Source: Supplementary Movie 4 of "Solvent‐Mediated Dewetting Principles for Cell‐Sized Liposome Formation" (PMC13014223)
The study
The authors make water-in-oil-in-water double emulsions (60-80 µm) in a microfluidic device and study how they turn into cell-sized liposomes. The oil shell holds the lipid DOPC in hexanol, a good lipid solvent that can leave, and paraffin oil. In dewetting, the oil draws off the inner aqueous compartment and a lipid bilayer can form. There are no living cells.

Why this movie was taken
It examines the objects after solvent removal. Double emulsions were kept in a gas-permeable PDMS chamber, 100 µm deep, which lets hexanol evaporate evenly. About 1 h after they were formed, flow was applied; the objects float freely and are not squeezed by the chamber. This is a single top view that looks like colour transmitted light. The standard recipe includes Alexa Fluor 488 in the inner phase and a rhodamine lipid, but no colour key is given for this movie. Scale bar 100 µm; no clock is printed and the frame interval is not stated.

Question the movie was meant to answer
After solvent removal, how are the liposomes and the oil arranged relative to each other, and how do they behave under flow?

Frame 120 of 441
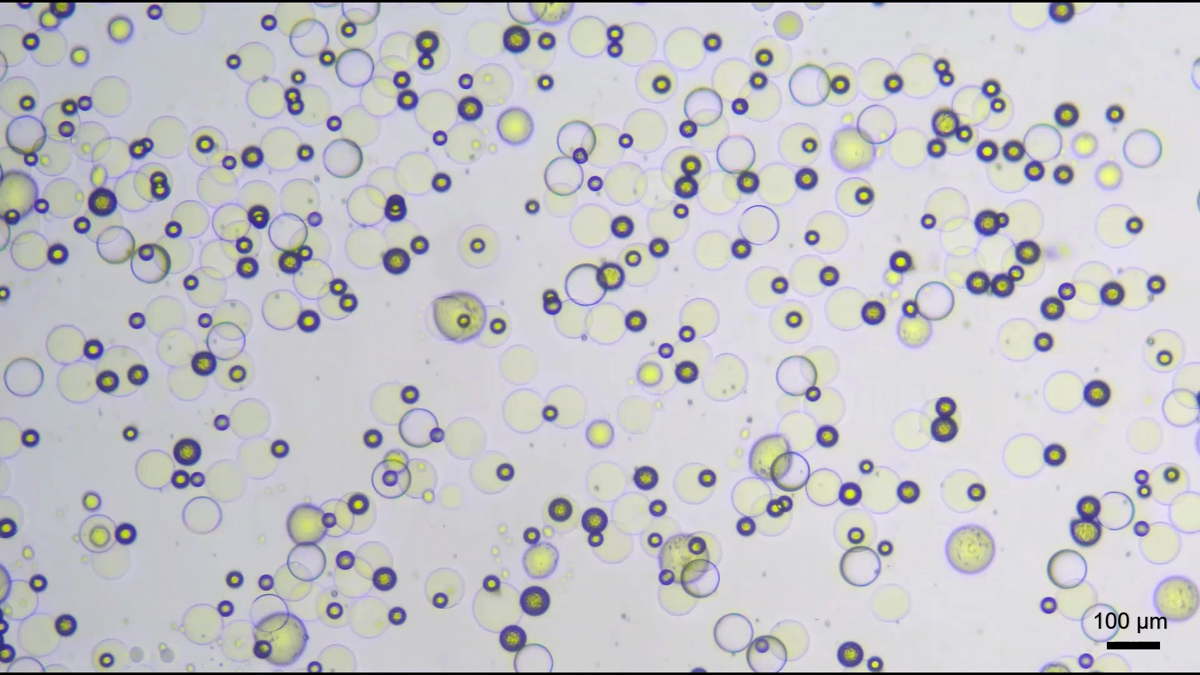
Each object began as a double emulsion: an aqueous core inside a shell of DOPC dissolved in hexanol and paraffin oil. Hexanol keeps the lipid dissolved; as it leaves, DOPC is expected to crowd the two oil-water interfaces. When adhesion between these monolayers outweighs the interfacial tension holding the oil spread, the oil retracts from the core and the monolayers zip into a bilayer.

About 1 h after formation, most cores appear to have dewetted. They are pale, faintly tinted discs about 75 µm across with very thin rims, so little oil encircles them. The compact drops with thick, strongly refracting edges, roughly 25-50 µm, are probably paraffin-rich oil. Many sit at a disc's edge or project over it, as a pocket left by partial dewetting would; others lie apart and may be oil droplets that never enclosed a core. Untinted rings of similar size, with sharper rims and no obvious oil bead of their own, are probably double emulsions that have not yet dewetted: in the study's dewetting movie intact emulsions look like this, then turn into pale discs bearing a bead. The larger, grainy bodies are probably merged or incompletely dewetted material.

A thin rim is compatible with a bilayer but cannot prove one, and a top view cannot separate attachment from overlap. Flow will test this: attached oil should travel with its liposome, while free oil should drift independently.

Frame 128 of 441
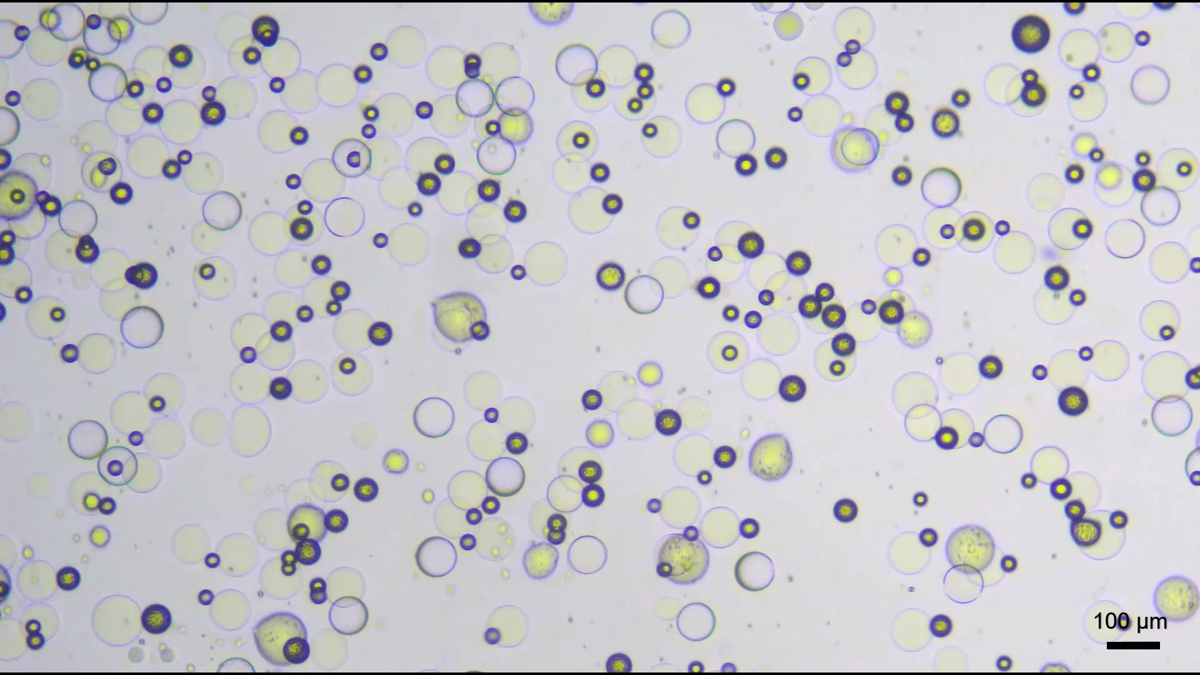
Flow is now carrying the dewetted products past material stuck to the chamber. Between the first frame and the next, every free object is replaced while the stuck material stays, so that single jump is probably a cut in the recording; afterwards the free objects drift steadily in one direction. The grainy bodies, several tinted globules and a few oil drops hold their places, so these have probably adhered to a chamber surface.

Most tinted discs and their nearby oil drops move at similar speeds, which fits attachment but could also be shared flow. A better case is a disc with a small drop at its leading edge: the two keep their spacing while overtaking a larger, slower oil drop, so this liposome probably carries its own residual oil. Other small drops outrun neighbouring discs, so not all oil is tied to the disc beside it. The speed differences probably reflect height in the chamber, with objects near a wall slowed.

An untinted ring and small oil drops cross stuck bodies without visible fusion or deformation, so those overlaps were probably at different depths. The discs stay round, with no visible rupture.

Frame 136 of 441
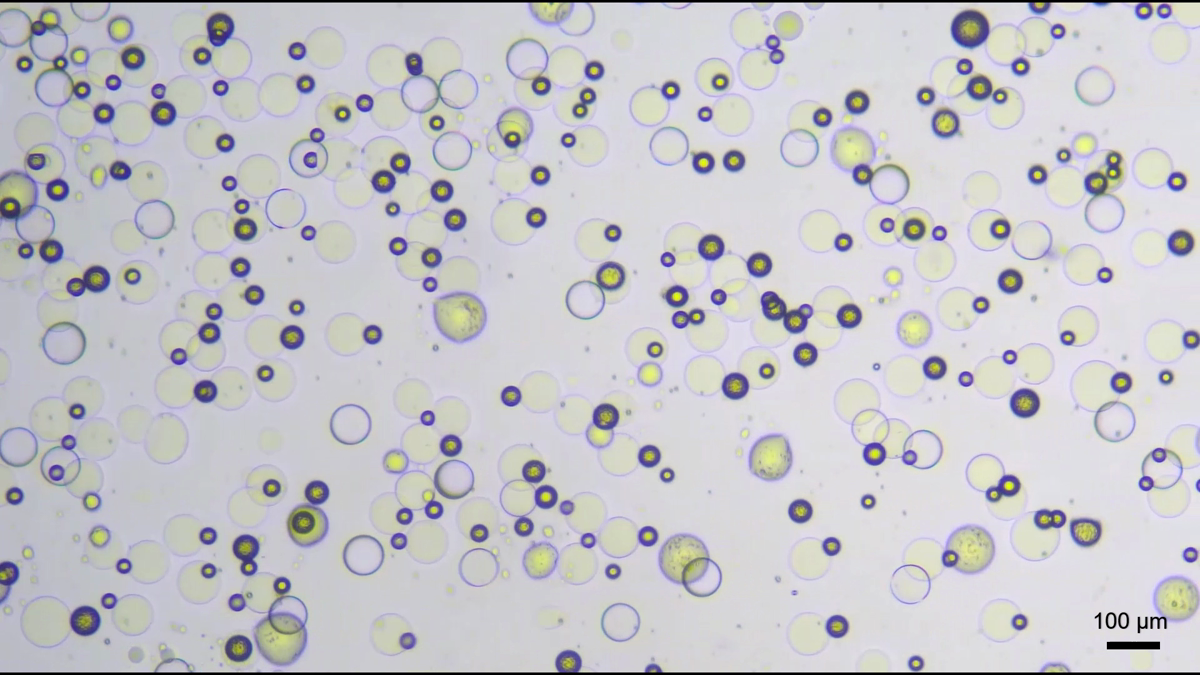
Steady flow now separates bound oil from free oil. Several tinted liposomes travel as pairs with one small oil drop, most covering about 110-200 µm, and keep their spacing. In the lower part of the field, one such pair gains on a solitary oil drop that advances only about 80 µm. Shared flow alone would not explain pairs that hold together while passing slower neighbours, so this strengthens the case that residual oil stays attached to many liposomes as a side pocket, as expected after partial dewetting.

Many thick-edged drops without an obvious partner lag behind. Paraffin oil is lighter than water, so these free drops probably ride near the ceiling, where flow is slower, though depth is not visible here.

Within a cluster, a small oil drop slides across a larger one without merging, and an untinted ring clears a stuck grainy body intact. These crossings fit different depths, or surfaces stabilised by lipid. Two untinted rings also keep a small drop within their outlines, so they may carry oil too. The stuck bodies remain fixed, and the followed liposomes stay round, so this flow neither strips their oil nor visibly ruptures them.

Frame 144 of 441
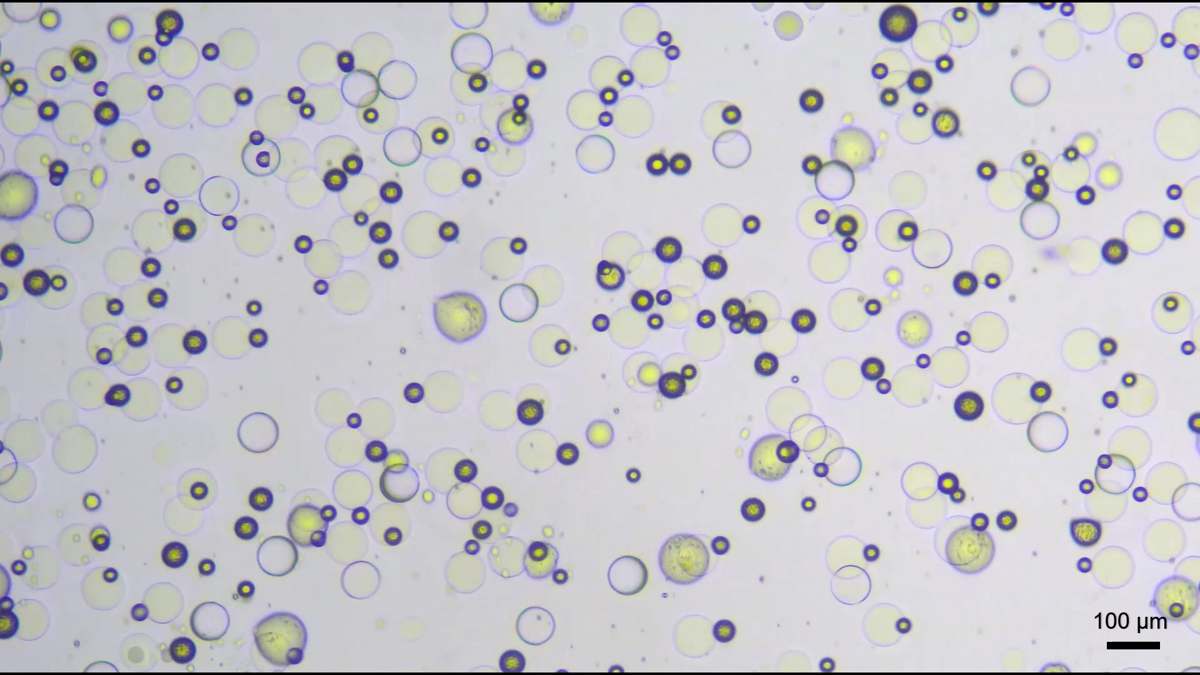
Many liposomes now travel with their oil pockets trailing. Most clear disc-and-drop pairs carry the drop on the upstream side, though others lead, and one drop that sat obliquely behind its liposome has swung directly behind it at nearly constant separation. Probably the oil pocket is held at the liposome surface but free to reorient, and may drag in slower fluid nearer a wall.

Tinted liposomes advance about 110-205 µm, typically near 150 µm, while larger oil drops typically cover only about 105 µm. One pair clears a stuck grainy body still joined, strengthening the case for attachment. Untinted rings lag the tinted liposomes slightly, typically about 125 µm, so they probably travel at another depth, perhaps because their oil is arranged differently.

A dark drop that had overlapped a stuck body drifts off it, so it was not trapped inside. Small drops cross larger ones without coalescing. The liposomes I can follow stay round.

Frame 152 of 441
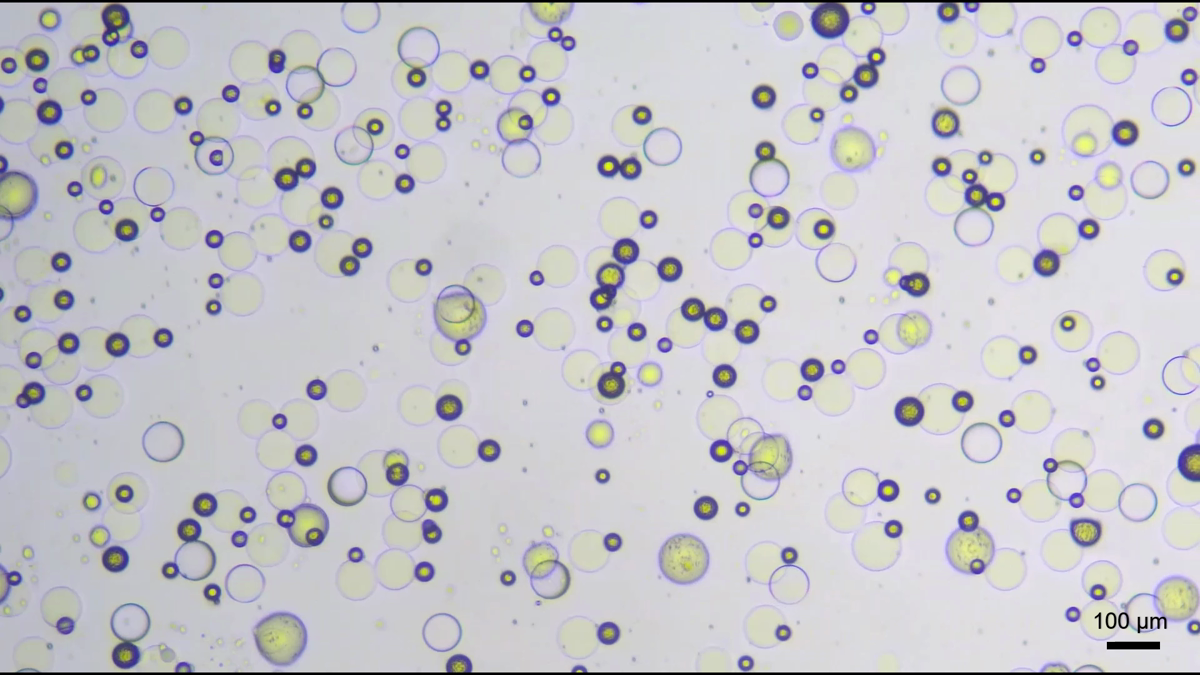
Neighbouring objects now reveal both contact and independent drift. An untinted ring, advancing about 120 µm, overtakes a slower oil drop at its leading edge. The drop shifts sideways and swings to the ring's flank while their centre distance stays almost constant. They therefore probably touch at the same depth, though a ring pushing past the drop would look the same as a mobile oil pocket sliding round its surface.

Tinted liposomes give firmer evidence of bound oil. One crosses a slower, larger drop with its small drop still alongside; both partners travel about 155 µm, against roughly 85 µm for the larger drop. Another carries its drop in front past a stuck grainy body, so the trailing arrangement noted earlier is common, not universal.

Two adjacent free oil drops drift as a doublet without coalescing. DOPC at their surfaces probably helps keep them apart. Stuck bodies hold their positions, and I see no liposome rupture.

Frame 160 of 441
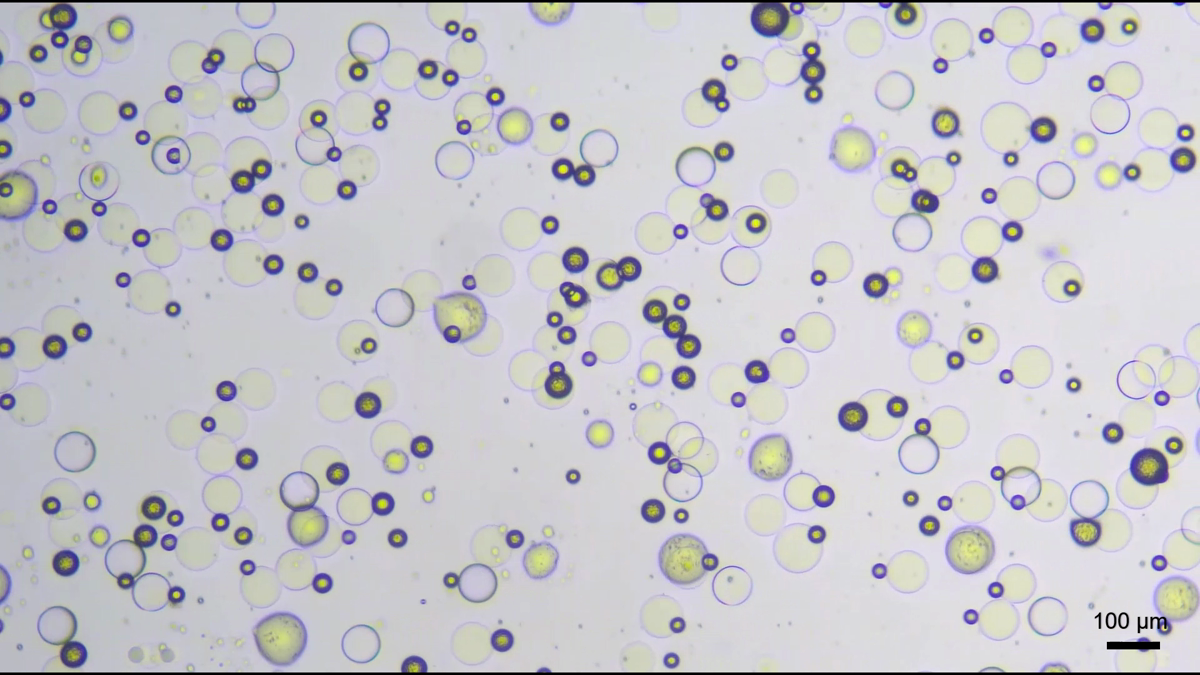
A decisive test of contact comes from the untinted ring whose oil drop had swung to its flank. The ring advances about 140 µm, the drop only about 80 µm; the drop slips round to the trailing side and a small gap then opens between them. This favours a passing encounter, in which the ring pushed round a slower free drop, over the mobile oil pocket I had left open.

By contrast, a tinted liposome with a trailing drop crosses a stuck globule, both travelling about 185 µm with unchanged spacing, as expected for oil bound to the liposome.

Free oil drops can meet without merging. A third drop catches a slower doublet to form a chain, which rotates in the flow, and another reaches a stationary, probably wall-stuck drop. DOPC at their surfaces probably delays coalescence. One small drop now overlaps a larger one, so its fate is unresolved.

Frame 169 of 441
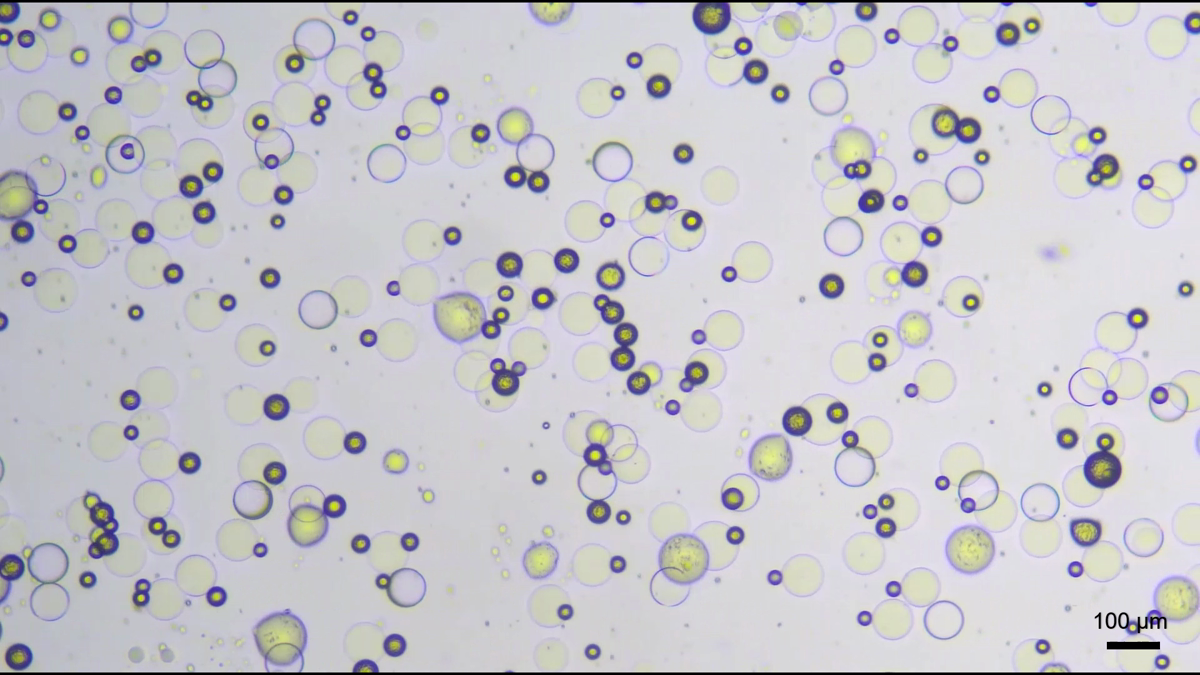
Flow now shows that contact between oil drops need not end in fusion. The drop that had reached the stationary oil drop slides across it, is deflected slightly and emerges on the downstream side as a separate drop, while the stationary one stays put, as expected if it is stuck to a wall. A small drop that overlapped a larger one also comes free, advancing about 115 µm against 60 µm, so it had not been absorbed. In the crowded trio, a middle drop is pushed downstream of its neighbour and a fourth joins, making a bent line of four distinct drops. DOPC at their surfaces probably slows film drainage, although sliding past at different depths would also spare some of them.

Bound oil behaves differently: one tinted liposome and its leading drop both travel about 170 µm with nearly unchanged spacing. Another keeps its trailing drop over roughly 130 µm. Even in this crowding, the liposomes I can follow stay round and intact.

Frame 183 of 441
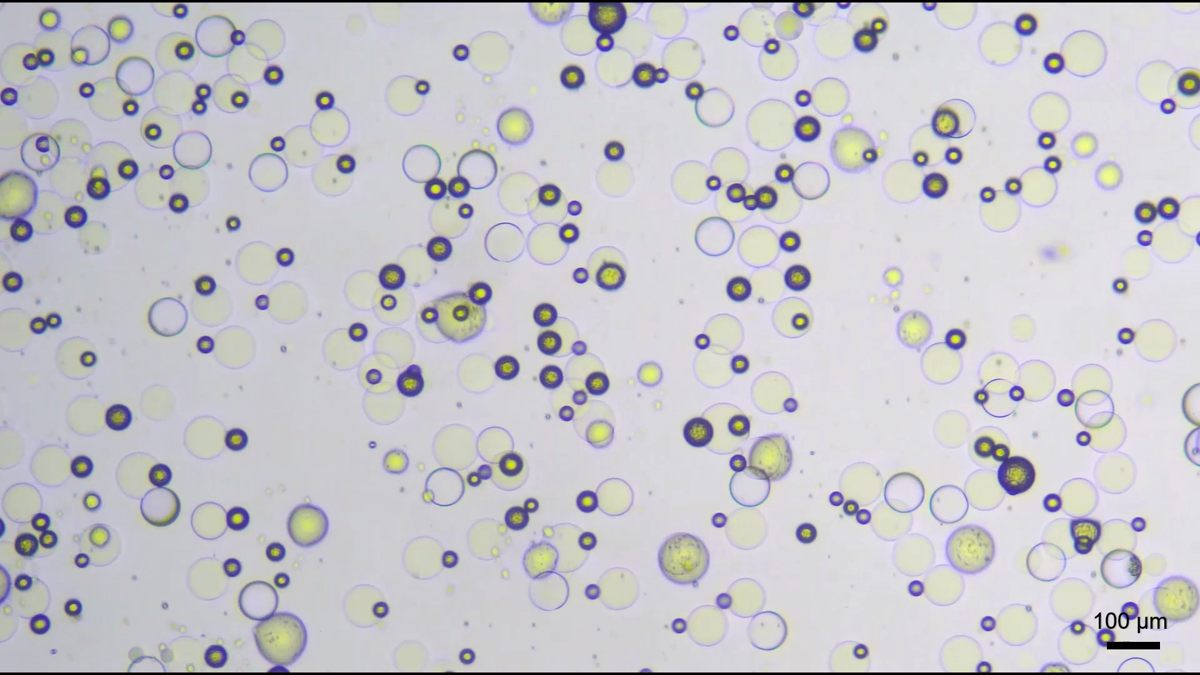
Contact between free oil drops is proving reversible. The bent line of four has loosened: its members advanced about 125-215 µm, and the third pulled ahead out of the line, while all four stayed separate. A tight group farther downstream also spread apart. The drops therefore do not adhere strongly to one another. DOPC monolayers may keep close contacts from fusing, although some drops may have overlapped at different depths and never touched.

A tinted liposome and its small leading drop behave quite differently. Both travel about 270 µm, and the drop passes across the stationary oil drop, followed by the disc, with spacing and relative angle almost unchanged. This is strong evidence for oil bound to the liposome, riding clear of the probably wall-stuck drop.

A newly arrived untinted ring carries a dark, grainy patch. The patch starts as a cap on the upstream edge and is moving onto the ring's visible face while it drifts, so the body is turning in the flow with material fixed to its surface. I see no liposome rupture.

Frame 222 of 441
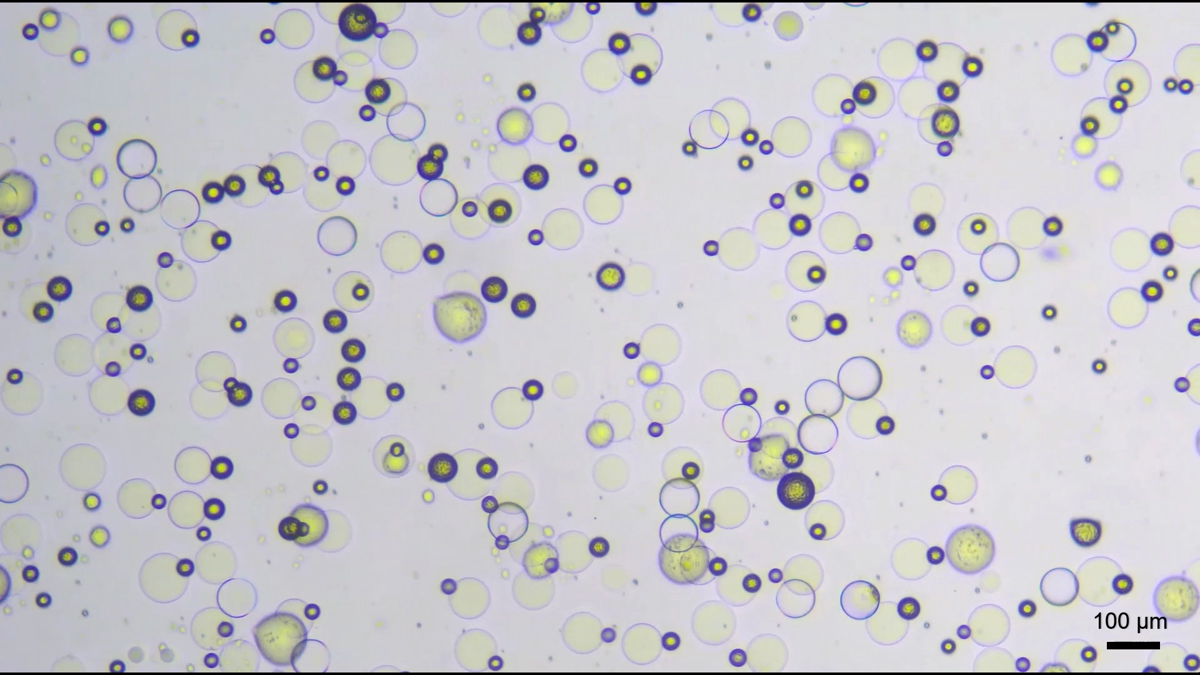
The strongest sign yet of bound oil is a tinted liposome with a small drop lying inside its outline: both travel about 830 µm, passing the edge of the stuck grainy body, and the drop stays near the disc's centre. Free oil drops upstream of that body cover only about 400-575 µm, so shared flow cannot easily explain the pairing. The oil pocket probably sits above or below the liposome here, rather than beside it.

Free oil still shows only loose contacts. The four-drop line re-forms as a column, its fourth member swinging into place, and passes the stuck body unmerged, so the earlier loosening was not a lasting separation. Two other drops slide past the stationary drop, and the faster then overtakes the slower without coalescing. Two untinted rings also pull ahead of two drops that had touched their outlines, so that oil was probably not bound.

The ring with the grainy patch advances about 490 µm while turning almost once. The patch crosses its face, stands out at the downstream edge, reappears within the outline and returns toward the upstream side. Material fixed to the surface of a freely rotating body explains this. Sliding along more than twice its circumference for about one turn, the ring is not rolling on a wall without slip. I see no rupture.

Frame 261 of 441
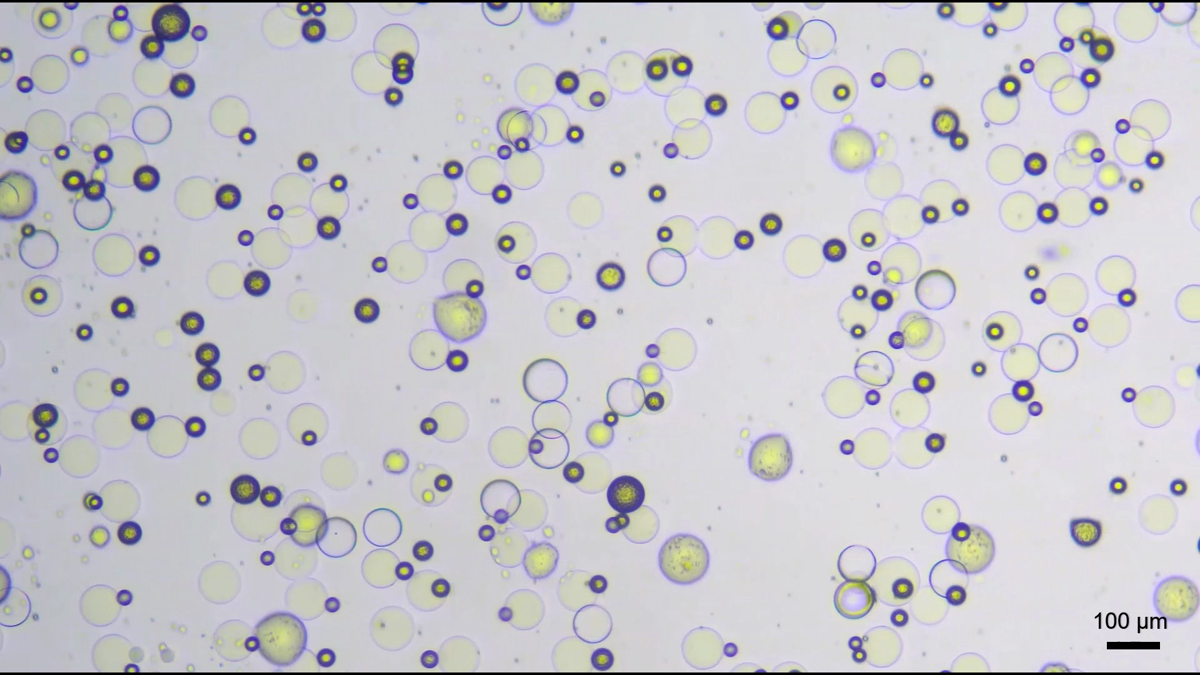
Faster liposomes are now breaking up loose groups of free oil without losing their own oil. A tinted liposome with a trailing drop threads between the third and fourth members of the free-drop column. Both partners travel about 510 µm with nearly unchanged spacing, while the leading three drops cover about 260-265 µm. The fourth is left well downstream, having moved about 370 µm, probably pushed or carried along. The middle two drops stay close together without fusing, as lipid-coated surfaces would allow.

Another liposome, with oil inside its outline, crosses a free drop and keeps its pocket, moving about 595 µm against 300 µm. Passing at different depths, or brief contact with little adhesion, would explain this.

The turning ring with the grainy patch stops dead at about frame 228, patch at the upstream edge, so it has probably stuck to a wall. Once it halts, a broad tinted band appears just inside its rim and thickens over the following frames, leaving a bright centre, so the object itself is changing. Probably its oil shell is redistributing at the wall or has begun to dewet; the study's dewetting movie shows a similar thick rim just before the oil gathers into a bead, but no bead forms here. I see no rupture among the liposomes I can follow.

